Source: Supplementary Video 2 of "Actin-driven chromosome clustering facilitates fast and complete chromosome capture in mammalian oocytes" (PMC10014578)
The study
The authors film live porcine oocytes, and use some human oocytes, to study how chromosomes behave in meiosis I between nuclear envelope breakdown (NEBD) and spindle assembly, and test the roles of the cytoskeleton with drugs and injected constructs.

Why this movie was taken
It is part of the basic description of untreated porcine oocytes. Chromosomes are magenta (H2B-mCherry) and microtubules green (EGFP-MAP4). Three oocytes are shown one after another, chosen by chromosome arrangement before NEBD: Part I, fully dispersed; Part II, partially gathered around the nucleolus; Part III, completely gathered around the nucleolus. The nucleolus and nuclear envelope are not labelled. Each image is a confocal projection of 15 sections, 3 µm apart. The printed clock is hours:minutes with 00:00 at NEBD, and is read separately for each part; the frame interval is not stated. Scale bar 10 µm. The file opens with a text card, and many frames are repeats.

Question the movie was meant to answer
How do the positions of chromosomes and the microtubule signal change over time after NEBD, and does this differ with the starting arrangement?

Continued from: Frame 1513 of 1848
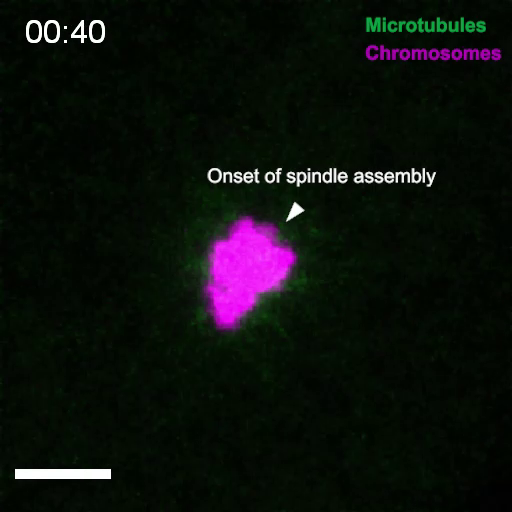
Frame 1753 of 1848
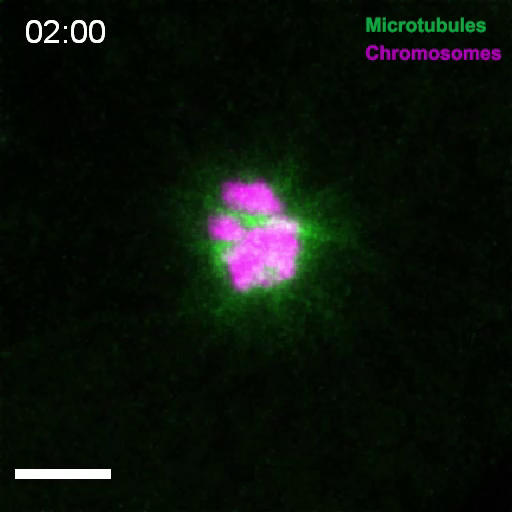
The third oocyte grows microtubules around its packed chromosomes and then into the cluster, where the bivalents begin to part. EGFP-MAP4 spreads into an uneven halo by 70 minutes, while the cluster's span falls from about 12.5 to 11.4 µm, although rotation may contribute. The last tightening thus happens inside a growing microtubule shell, which might help to press the chromosomes together.

A microtubule bundle appears faintly across the cluster at about 80 minutes and by 100 minutes runs brightly between bivalents. By 120 minutes that cleft is wider, EGFP-MAP4 fills it and emerges as a bright tuft on one side, and the span is back near 12.5 µm. Growing or sliding microtubules are probably wedging the chromosomes apart, as in the other two oocytes.

Fine fibres radiate several micrometres in many directions, with no paired poles, so bipolarity is still to come. Despite the earliest marked onset, this oocyte has opened its cluster least by two hours, so a closely gathered start did not speed later spindle assembly here. No chromosome is visibly left outside.

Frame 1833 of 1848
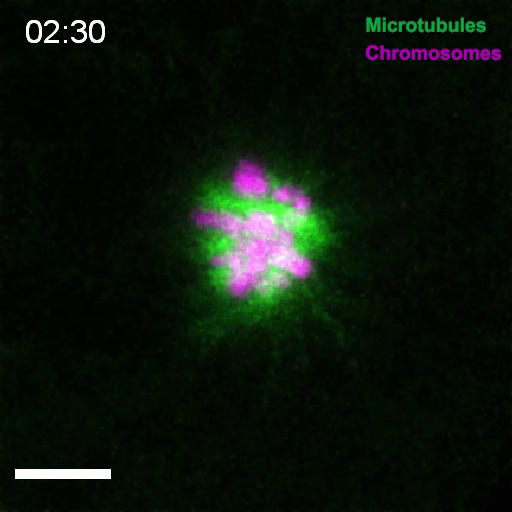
The third oocyte now fills its chromosome cluster with microtubules, and bivalents move out to the surface of a rounded mass, as in the dispersed oocyte by about 90 minutes. Between 120 and 150 minutes, EGFP-MAP4 widens the cleft and thickens into an uneven body about 14 µm across, while the chromosomes spread from about 12.5 by 10 µm to 14.5 by 13 µm. Individual bodies separate at the rim, and one elongated bivalent points outward, which fits microtubules pushing on chromosomes, perhaps through chromokinesins. Two thick bundles meet on one side of the mass, perhaps the start of one pole, with no matching focus opposite, so bipolarity remains unobserved here. Chromosomes still overlapping the middle may lie above or below the core.

Across the three oocytes, chromosomes gather within about 30 minutes from any starting layout. An organised microtubule array comes later, but weak EGFP-MAP4 haze already appears as gathering ends, and dense microtubules later spread the chromosomes again. The starting layout mainly changes how far they travel. Actin contraction remains a candidate for the long-range force; this untreated series cannot identify it.

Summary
The pig oocyte enters meiosis I with its chromosomes in a large nucleus, and gathers them before building a spindle. Before NEBD, H2B-mCherry spans about 36–38 µm in the dispersed oocyte, 33 µm in the partly gathered one and 25 µm in the fully gathered one. After NEBD the chromosomes move inward, outliers included, reaching about 15 µm by 00:30 in the first two oocytes and 13 µm by 00:20 in the third. They then tighten slowly to about 11–13.5 µm. A weak EGFP-MAP4 haze surrounds the forming cluster from about 00:20, perhaps partly free probe in the former nuclear space, and strengthens at 00:30–00:40 as gathering ends; the authors mark spindle onset at 00:50, 01:00 and 00:40, respectively. Microtubules next fill the cluster and the bivalents spread, probably pushed by them. The first two records end at 02:00 and the third reaches 02:30. Only the second has fibres ordered along one axis, and none has a focused bipolar spindle. Early gathering probably keeps all chromosomes within reach of one spindle.

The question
The movie clearly answers how the signals change in these three oocytes: chromosomes converge within about 20–30 minutes, mostly before an organised microtubule array is visible, and later spread as microtubules grow among them. Frames 273–313, 841–889 and 1393–1417 show gathering; frames 385–553, 961–1177 and 1513–1833 show microtubule growth. The final tightening overlaps with early microtubule accumulation, so gathering and microtubule growth are not cleanly separate steps.

It answers the comparison only partly. A wider start means a longer journey, and outliers arrive last, but all three oocytes reach a similar compact state. Onset and later spindle progress do not follow starting layout, and one oocyte per class, with depth flattened, cannot establish differences. The force is not reported here. Companion movies of this study show F-actin cables touching chromosomes 5–15 minutes after NEBD, and a microtubule cage around the cluster in an oocyte fixed at about 30 minutes. They also show slow gathering in one of two oocytes treated with both nocodazole and cytochalasin D, alongside a shrinking nuclear lamina. Actin early, microtubules late and lamina as a slow backup would fit, but this movie does not test it.

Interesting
1. EGFP-MAP4 briefly fills a sphere 7–9 µm across, probably the nucleolus: at NEBD in two oocytes, at 00:10 in the third, where it shrinks to about 4 µm by 00:20. It could mark probe entry before nucleolar disassembly. The signal is clear, its identity moderately sure. Co-image a nucleolar protein, tubulin and inert EGFP, every minute.

2. Distant chromosomes lag, then close quickly: the second oocyte's far body stays about 16 µm from the main group at 00:10, is probably 11 µm away at 00:20 and joins by 00:30, implying about 1 µm per minute late on. A contractile network may reach them late. The lag is clear; speed and mechanism are uncertain. Track chromosomes in 3D with labelled actin, then disrupt actin or microtubules.

3. Dense microtubules partly undo gathering, moving bivalents around a central mass (first oocyte by 01:30, third by 02:30). This may expose kinetochores for attachment. I am fairly sure of the spreading, not its purpose; in a companion oocyte with inactive Ran T24N and no normal spindle, the cluster stays compact for hours, which fits microtubules doing the spreading. Inhibit chromokinesins or depolymerise microtubules after gathering, then score attachments and segregation.

